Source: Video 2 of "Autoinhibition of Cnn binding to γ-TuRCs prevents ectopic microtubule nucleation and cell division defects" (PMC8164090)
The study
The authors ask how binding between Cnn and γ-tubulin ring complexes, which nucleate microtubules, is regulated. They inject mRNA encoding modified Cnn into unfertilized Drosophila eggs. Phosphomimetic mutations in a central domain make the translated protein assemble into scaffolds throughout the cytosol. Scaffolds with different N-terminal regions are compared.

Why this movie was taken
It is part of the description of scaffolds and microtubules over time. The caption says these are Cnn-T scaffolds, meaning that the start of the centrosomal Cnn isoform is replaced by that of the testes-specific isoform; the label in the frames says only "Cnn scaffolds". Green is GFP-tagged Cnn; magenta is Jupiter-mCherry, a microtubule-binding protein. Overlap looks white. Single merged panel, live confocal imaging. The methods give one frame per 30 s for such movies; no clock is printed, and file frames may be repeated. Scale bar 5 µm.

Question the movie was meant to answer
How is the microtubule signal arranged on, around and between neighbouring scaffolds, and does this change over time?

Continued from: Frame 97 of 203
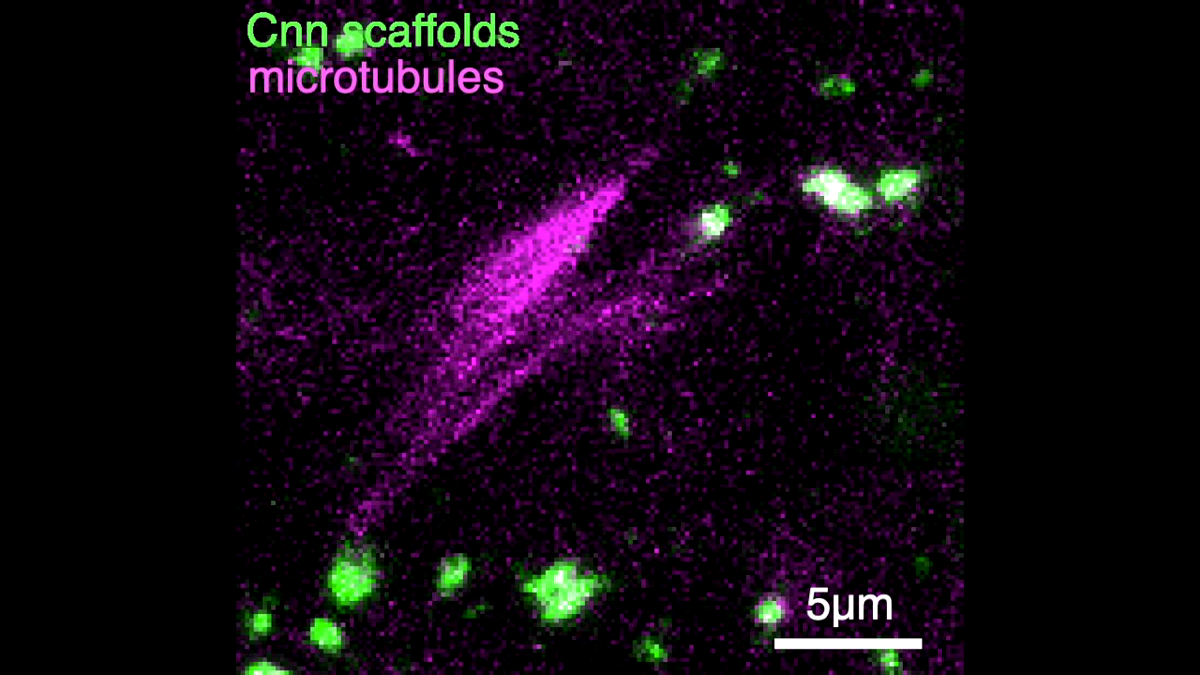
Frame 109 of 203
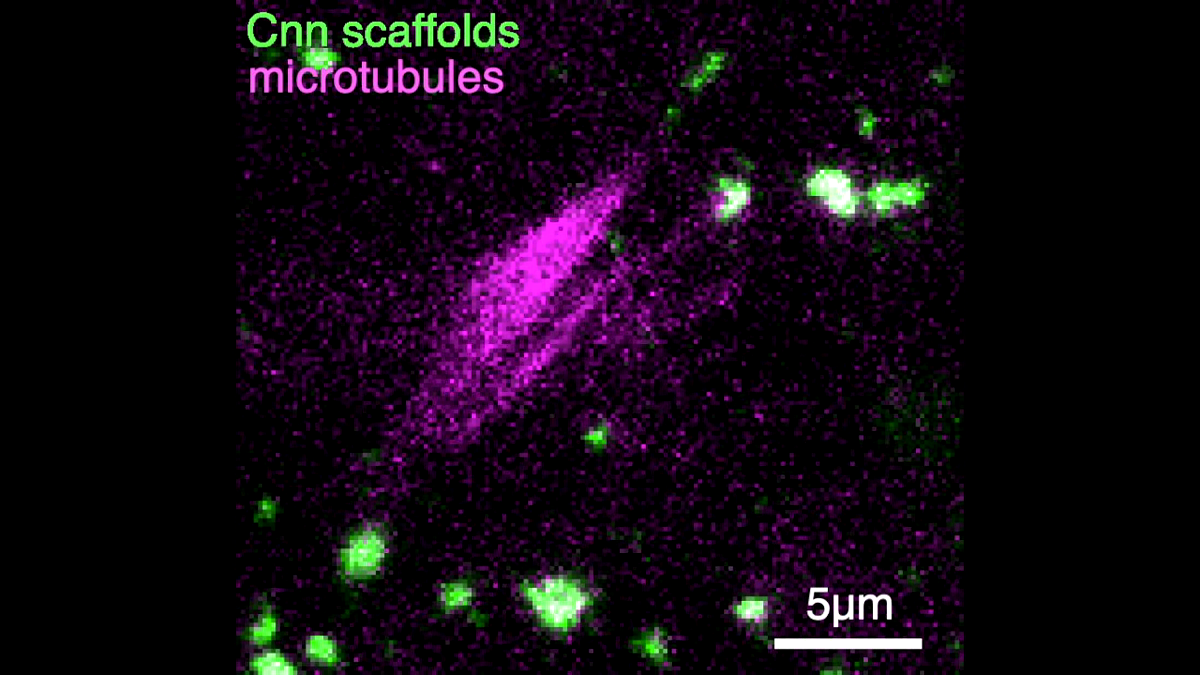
The array is remodelling instead of closing the gap between scaffolds. The weaker bundle's narrow end has withdrawn from the lower-left scaffold, leaving only sparse Jupiter across about 3 µm. Its remaining part has split into roughly parallel strands beside the still dense main bundle. The total Jupiter in the array has barely changed, so sliding or drawing in of existing microtubules fits better than net depolymerization, though a tilt out of focus at that end remains possible. The lasting association I inferred looks intermittent.

The lower-left and central scaffolds both moved about 1 µm in a similar direction, leaving their separation almost unchanged. This gives no support to continued pushing by microtubules and fits local flow better. The central scaffold has lost its tail and become crescent-shaped, with Jupiter still on it and a faint strand approaching without a clear join. The large scaffold and its neighbour stay in contact.

Beyond the main bundle's upper tip, a small Cnn piece and an elongated one now lie roughly in line with its axis. They could mark an association there, but a gap of over 1 µm remains.

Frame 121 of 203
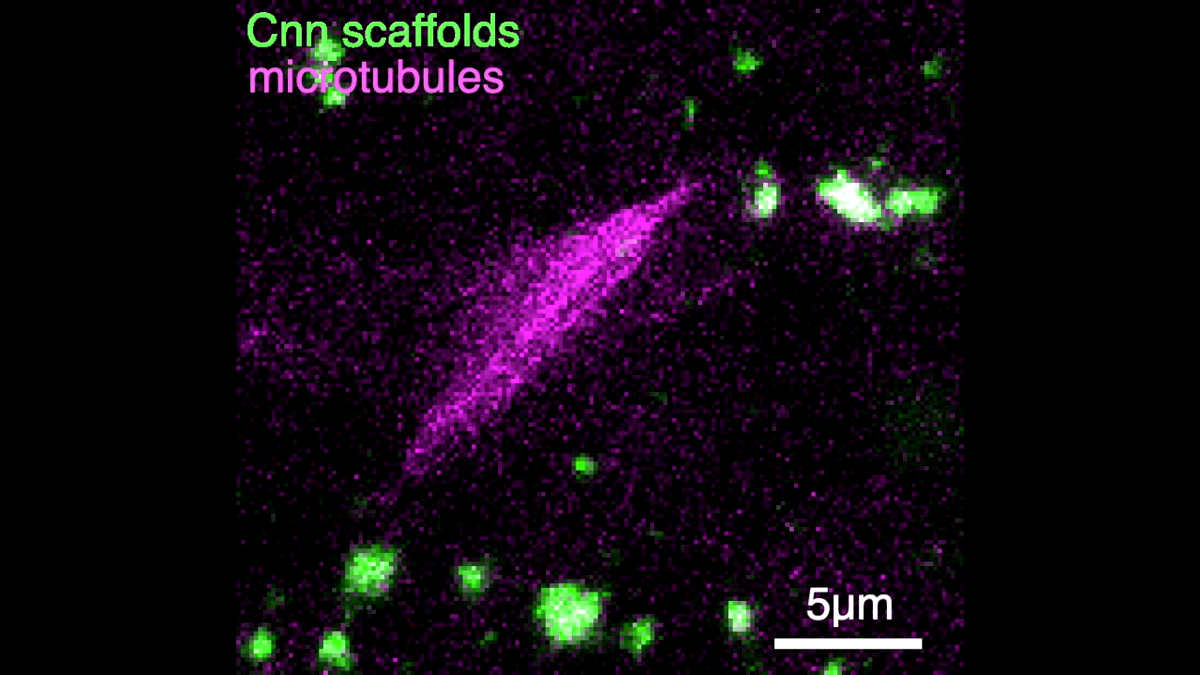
The microtubules have drawn together into one spindle-shaped array about 14 µm long, tapering at both ends toward scaffolds. The weaker strands are no longer separate from the main bundle, and its densest Jupiter region is now less saturated and spread along the length, while the total signal has fallen only slightly. That pattern fits crosslinking and sliding of existing microtubules, perhaps by motors, though growth or tilting into focus could also contribute.

The lower tip again points at the lower-left scaffold, with faint Jupiter across a gap of roughly 2 µm, so their association is being renewed rather than lost. The upper tip has swung toward the central scaffold, stopping a slightly shorter distance away; this weakens my suggestion that the Cnn pieces beyond the old tip marked an association. Those two scaffolds are about 1 µm further apart as the array lengthens, which reopens the possibility of pushing, although flow remains possible.

A small Cnn piece overlaps the bundle's edge. Probably the same piece overlapped it two intervals ago and lay beside it in the last one, so passing above or below is at least as likely as capture.

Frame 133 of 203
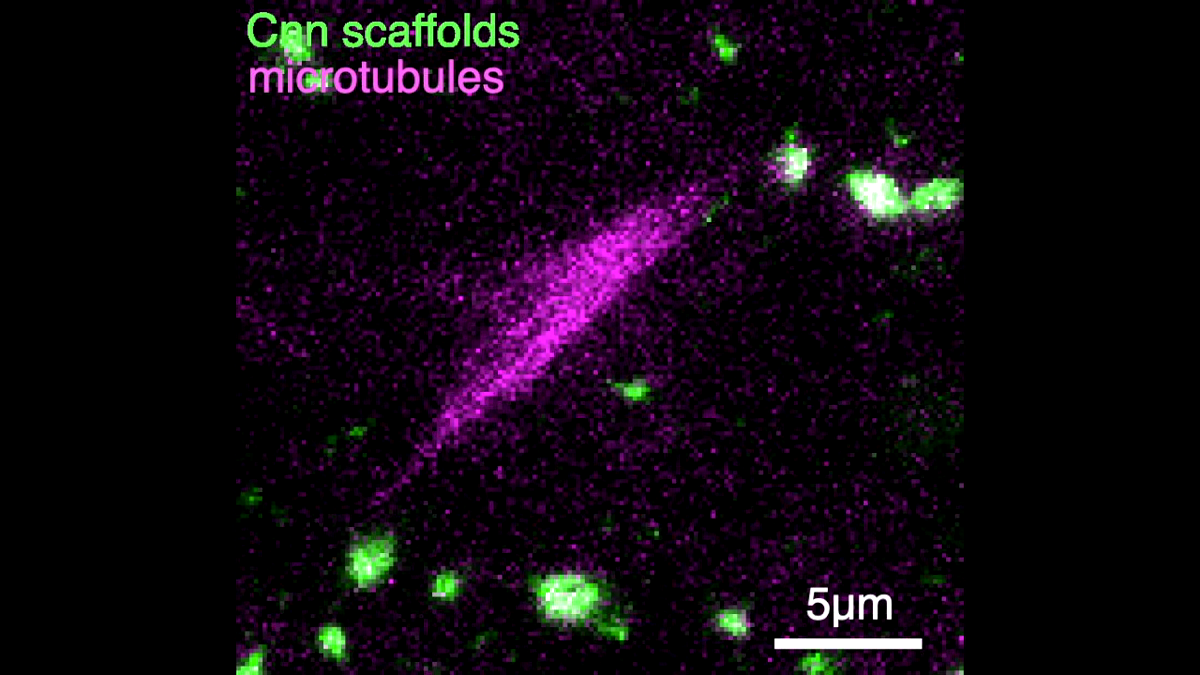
The array keeps its spindle shape but becomes asymmetric. Its lower end has narrowed into a thin thread of Jupiter that reaches to about 1 µm from the lower-left scaffold, which fits a few microtubules probing or being focused toward it. The upper end has become broader and dimmer, with sparse Jupiter approaching the central scaffold but no resolved join, so its microtubules may be splaying, shortening or leaving focus.

The central scaffold has moved about 1.5 µm away roughly along the array axis, while the lower-left scaffold barely shifted. Pushing could widen the gap this way, but a small free scaffold beside the array moved about 3 µm in a similar direction, so local flow is at least as likely.

A thin Cnn streak now lies along the upper edge, aligned with the array. It could be the piece that overlapped the edge earlier, carried along microtubules, or a different fragment. At the bottom, the largest scaffold now touches a small Cnn body, supporting capture as one source of projections.

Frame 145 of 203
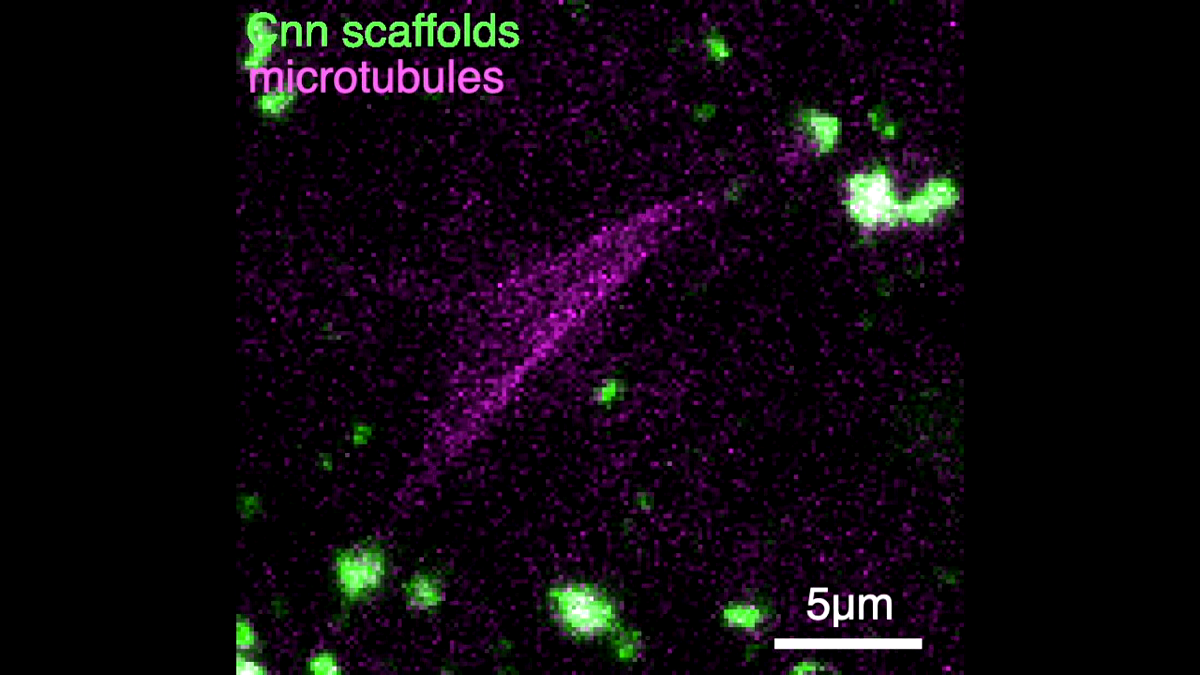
The array is losing microtubules or loosening. Its Jupiter signal has fallen by about half within one interval, along most of its length, and the dense core has thinned to a few strands with diffuse signal on one flank. Jupiter stays bright on the larger scaffold of the pair beyond the central one, so general bleaching is unlikely to explain this. Depolymerization, splaying or tilting out of focus could.

The thread toward the lower-left scaffold has given way to a blunter, fainter end, so that contact was again transient. The upper end has narrowed and curves toward a faint Cnn piece, probably the former streak. Beyond it, a Jupiter patch sits just off the array-facing side of the central scaffold, while Jupiter on the scaffold itself has dropped by about half with Cnn unchanged. Microtubules may have shifted from the scaffold to its side, but gaps to the array remain.

The two end scaffolds have moved about 2 µm further apart while the array weakened and shortened, which counts against pushing in this interval. The Cnn contact between the nearby pair, present since they met, has thickened into a bright neck, and the bottom scaffold keeps its small attached body, supporting adhesion between scaffolds.

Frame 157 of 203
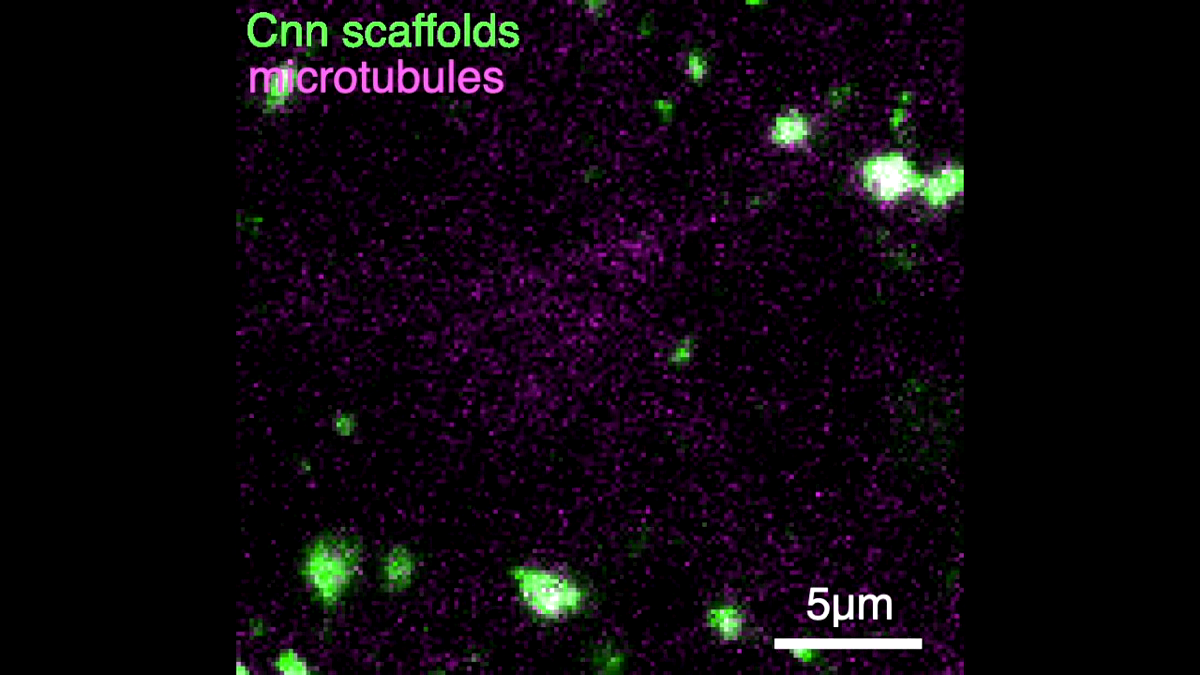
The microtubule array between the scaffolds has largely come apart within a single interval, about 30 s, while the microtubules on the scaffolds persist. Its long strands and both tapered ends have gone, leaving a broad Jupiter haze in the middle, about as faint as the cloud from which the array first emerged. Rapid depolymerization or loss of crosslinking would explain this. The array may also have tilted or sunk out of focus, since a blurred bundle would look equally hazy, although many scaffolds are still sharp. Jupiter remains strong on the larger scaffold of the pair and has recovered on the central one, now round and compact. Scaffold-associated microtubules may therefore be more stable, or continually renewed by local nucleation.

The two end scaffolds both moved about 1 µm in the same direction, keeping their separation. They neither recoiled nor drew together as the array faded, so it probably carried little force between them; local flow fits better.

The largest bottom scaffold appears to have lost its small attached body, so the adhesion I inferred there was weak or only apparent.

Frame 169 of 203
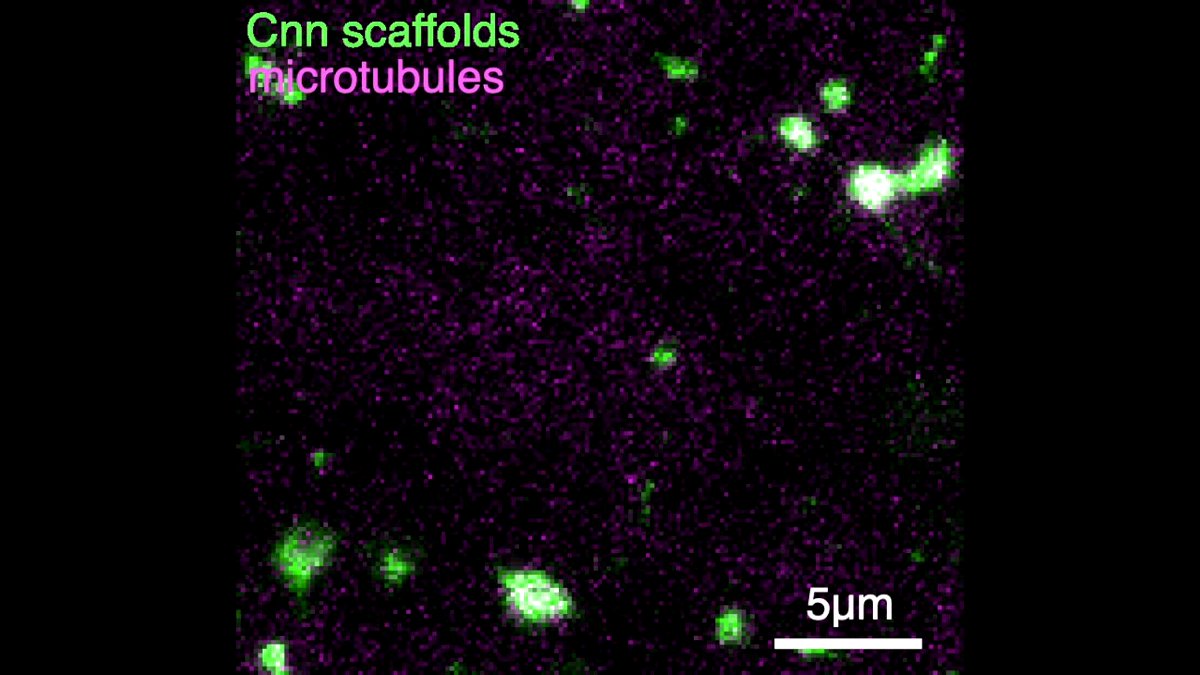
The microtubule array has now lost nearly all visible structure, with only a faint, patchy Jupiter haze where it stood, while the larger scaffolds keep their microtubules. Continued loss with no new strands fits disassembly and dispersal. However, a faint Cnn patch near the central scaffold is now a sharp, compact body, probably risen into focus, so the array's remains could equally have moved out of it. The end scaffolds still show no clear recoil, in keeping with little tension between them.

Jupiter stays strongest on the larger scaffold of the joined pair, consistent with local nucleation or retention, and is little changed on its partner, so a Cnn connection does not by itself even out the microtubules of two joined bodies. The partner has swung round and elongated, yet the Cnn neck holds and looks thicker, supporting a real, flexible connection. A thin broken trail of Cnn with weak Jupiter extends about 2 µm from the larger scaffold, perhaps shed material. The pair has moved about 0.6 µm closer to the central scaffold without a visible microtubule bridge, so flow could explain this.

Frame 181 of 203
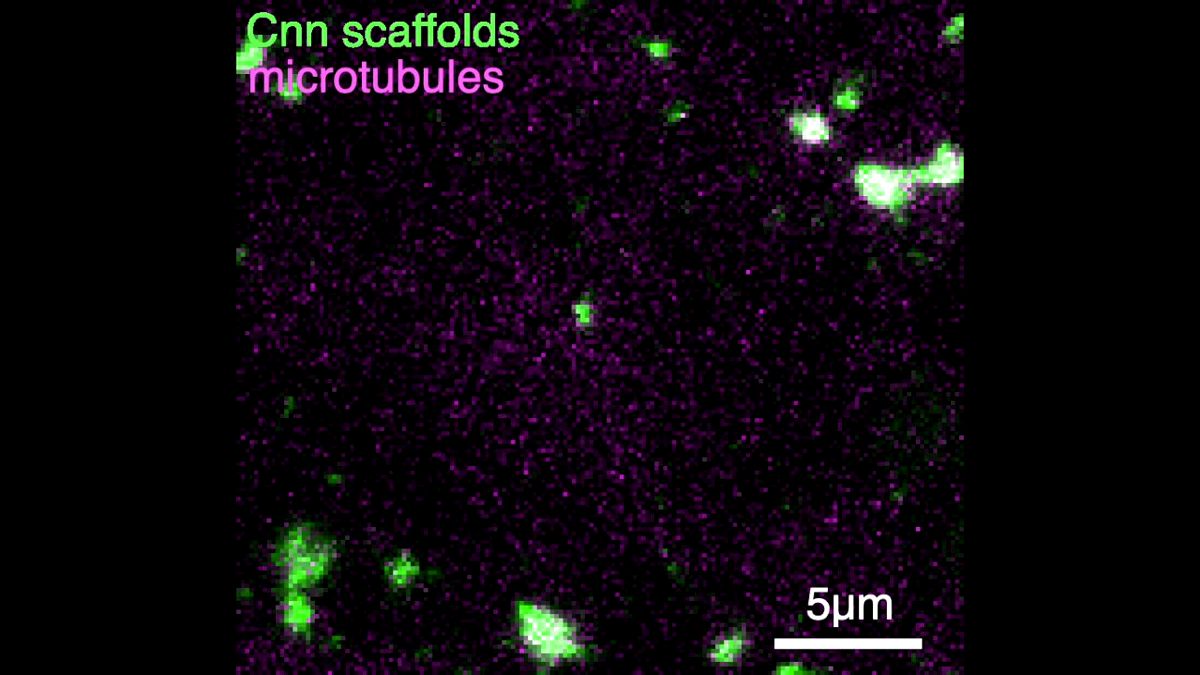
The microtubule array has not re-formed, while the scaffolds keep their own microtubules. The cytoplasm between the former end scaffolds holds only diffuse Jupiter with no strands. Nothing has come back into focus, so disassembly gains some weight over tilting away.

Jupiter has risen clearly on the central scaffold and on the smaller member of the joined pair, while the larger member stays high. This fits continued local nucleation or retention at scaffolds, though focus could contribute. The lower-left scaffold stays Jupiter-poor, so scaffolds still differ in how many microtubules they hold.

The pair's Cnn neck has lengthened and thinned without breaking, so it behaves as a stretchable connection. A compact Cnn body now adjoins the lower-left scaffold where a faint tail pointed before. It is probably the nearby small body, moved about 1.7 µm and captured, but the tail could have condensed instead. No microtubules are resolved at that contact, so direct Cnn adhesion seems likelier than a microtubule tether.

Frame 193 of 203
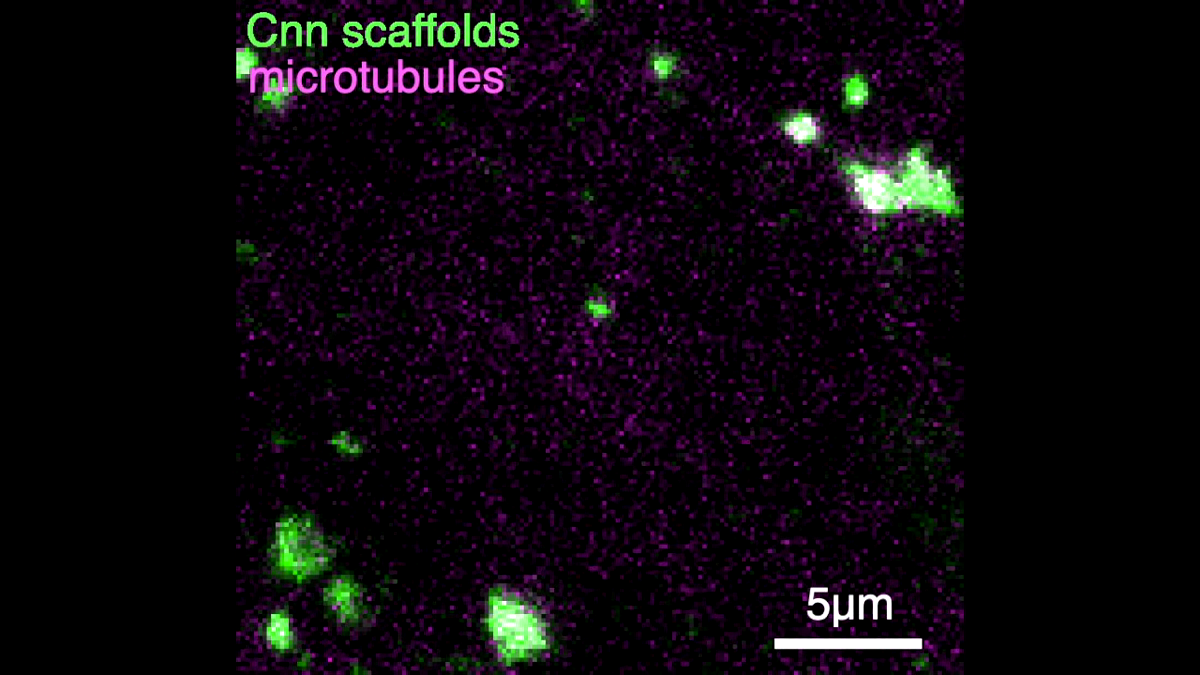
The bundled array stays gone, and the scaffolds still hold their own microtubules while their contacts are remade. The cytoplasm between the former end scaffolds contains only diffuse Jupiter, so the array was a transient structure in this plane, although one out of focus cannot be excluded.

The joined pair has drawn together, its thin Cnn neck replaced by a broad junction. This fits a viscoelastic link recoiling, or the partner simply turning or being carried inward. Jupiter stays concentrated on the larger member and the central scaffold but overlaps less of the partner, so the increase I noted there did not last.

The body beside the lower-left scaffold is now separated by about 1 µm, which weakens my inference of Cnn adhesion: the contact was brief or only apparent. Another small body has moved about 2 µm toward that scaffold, while a fragment above moved away. With no microtubule strand joining them, uneven local flow is the likeliest cause.

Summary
Phosphomimetic Cnn assembles into scaffolds without centrioles. These presumably gather γ-tubulin complexes, as artificial Cnn scaffolds are reported to do (PMC10497398), since Jupiter, the microtubule reporter, concentrates on many of them, though unequally. The file holds only 17 distinct images, each repeated for about 12 frames, so at 30 s per image the movie covers about 8 min.

From frame 1 to frame 49 (0-2 min), Jupiter lay mainly on scaffolds, with a faint cloud between them. The scaffolds moved up to about 2.5 µm per 30 s, changed shape and made or lost contacts, while Jupiter on the two largest fell by more than half. By frame 61 (2.5 min), a fan and streak of Jupiter had appeared in the cloud without Cnn enrichment. They grew into dense, roughly parallel bundles by frame 97 (4 min) and merged by frame 121 (5 min) into one spindle-shaped array about 14 µm long, tapering toward two scaffolds. Jupiter on the large scaffold recovered over the same period. Crosslinking and motor sliding probably shaped the array. It had lost about half its signal by frame 145 (6 min), was a haze 30 s later (frame 157) and had not re-formed by frame 193 (8 min). Disassembly is likely, although movement out of focus remains possible. Several scaffolds kept strong Jupiter afterwards, so their microtubules probably persist or are continually renewed.

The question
The movie answers this partly. On scaffolds, Jupiter forms dense, unresolved accumulations that vary between bodies (frames 1, 97, 193) and over time, dipping on the largest toward frame 49. Around them it gives only occasional fringes or short streaks (frames 25, 49), never a clear aster, although Cnn-T scaffolds in Video 1 of the same study do carry asters. Between two scaffolds, it forms a transient spindle-shaped array. It emerges by frame 61, is dense at 97, merges at 121 and disperses from 145 to 157, so it lasts about 4 min. The tips repeatedly approached the scaffolds, but lasting contact was not resolved. A single focal plane cannot show whether the scaffolds nucleated these microtubules or captured ones made elsewhere. Video 3 also shows spindle-like arrays that form and fade together, so this one is not unique, but how common they are remains open.

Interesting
1. The array's densest region arose away from visible Cnn, inside a pre-existing Jupiter cloud, and the scaffold at its lower end was Jupiter-poor throughout the array's life. Scaffolds may focus microtubules that they did not nucleate; Augmin-dependent cytosolic growth, known from fly embryos lacking Cnn (PMC3898610), is one source. The observation is fairly sure, the meaning is not. Image volumes with EB1 and γ-tubulin markers to locate growth and nucleation, and repeat with Augmin blocked.

2. The array vanished within about a minute while scaffold Jupiter persisted, suggesting two populations with different stability. Yet scaffold Jupiter also dipped before the array and recovered as it grew, and in Video 3 it rises as arrays form, so both may respond to a shared change in the cytoplasm. Confidence is moderate, because focus could contribute. Apply cold or colchicine during volumetric imaging and compare their loss, photobleach Jupiter alongside labelled tubulin to separate tubulin turnover from reporter exchange, and co-image a cell-cycle kinase reporter.

3. The end scaffolds separated from about 15 µm (frame 85) to 22 µm (frame 145), roughly 2.6 µm per min, then hardly further. Over the same period the bottom and large scaffolds, which the array did not join, separated by only about 1 µm. The array may have pushed its end scaffolds, but free bodies also moved, separation was fast even as the array weakened, and there was no recoil, so confidence is low. Cut the array with a laser, inhibit kinesin-5, and track inert beads to measure flow.

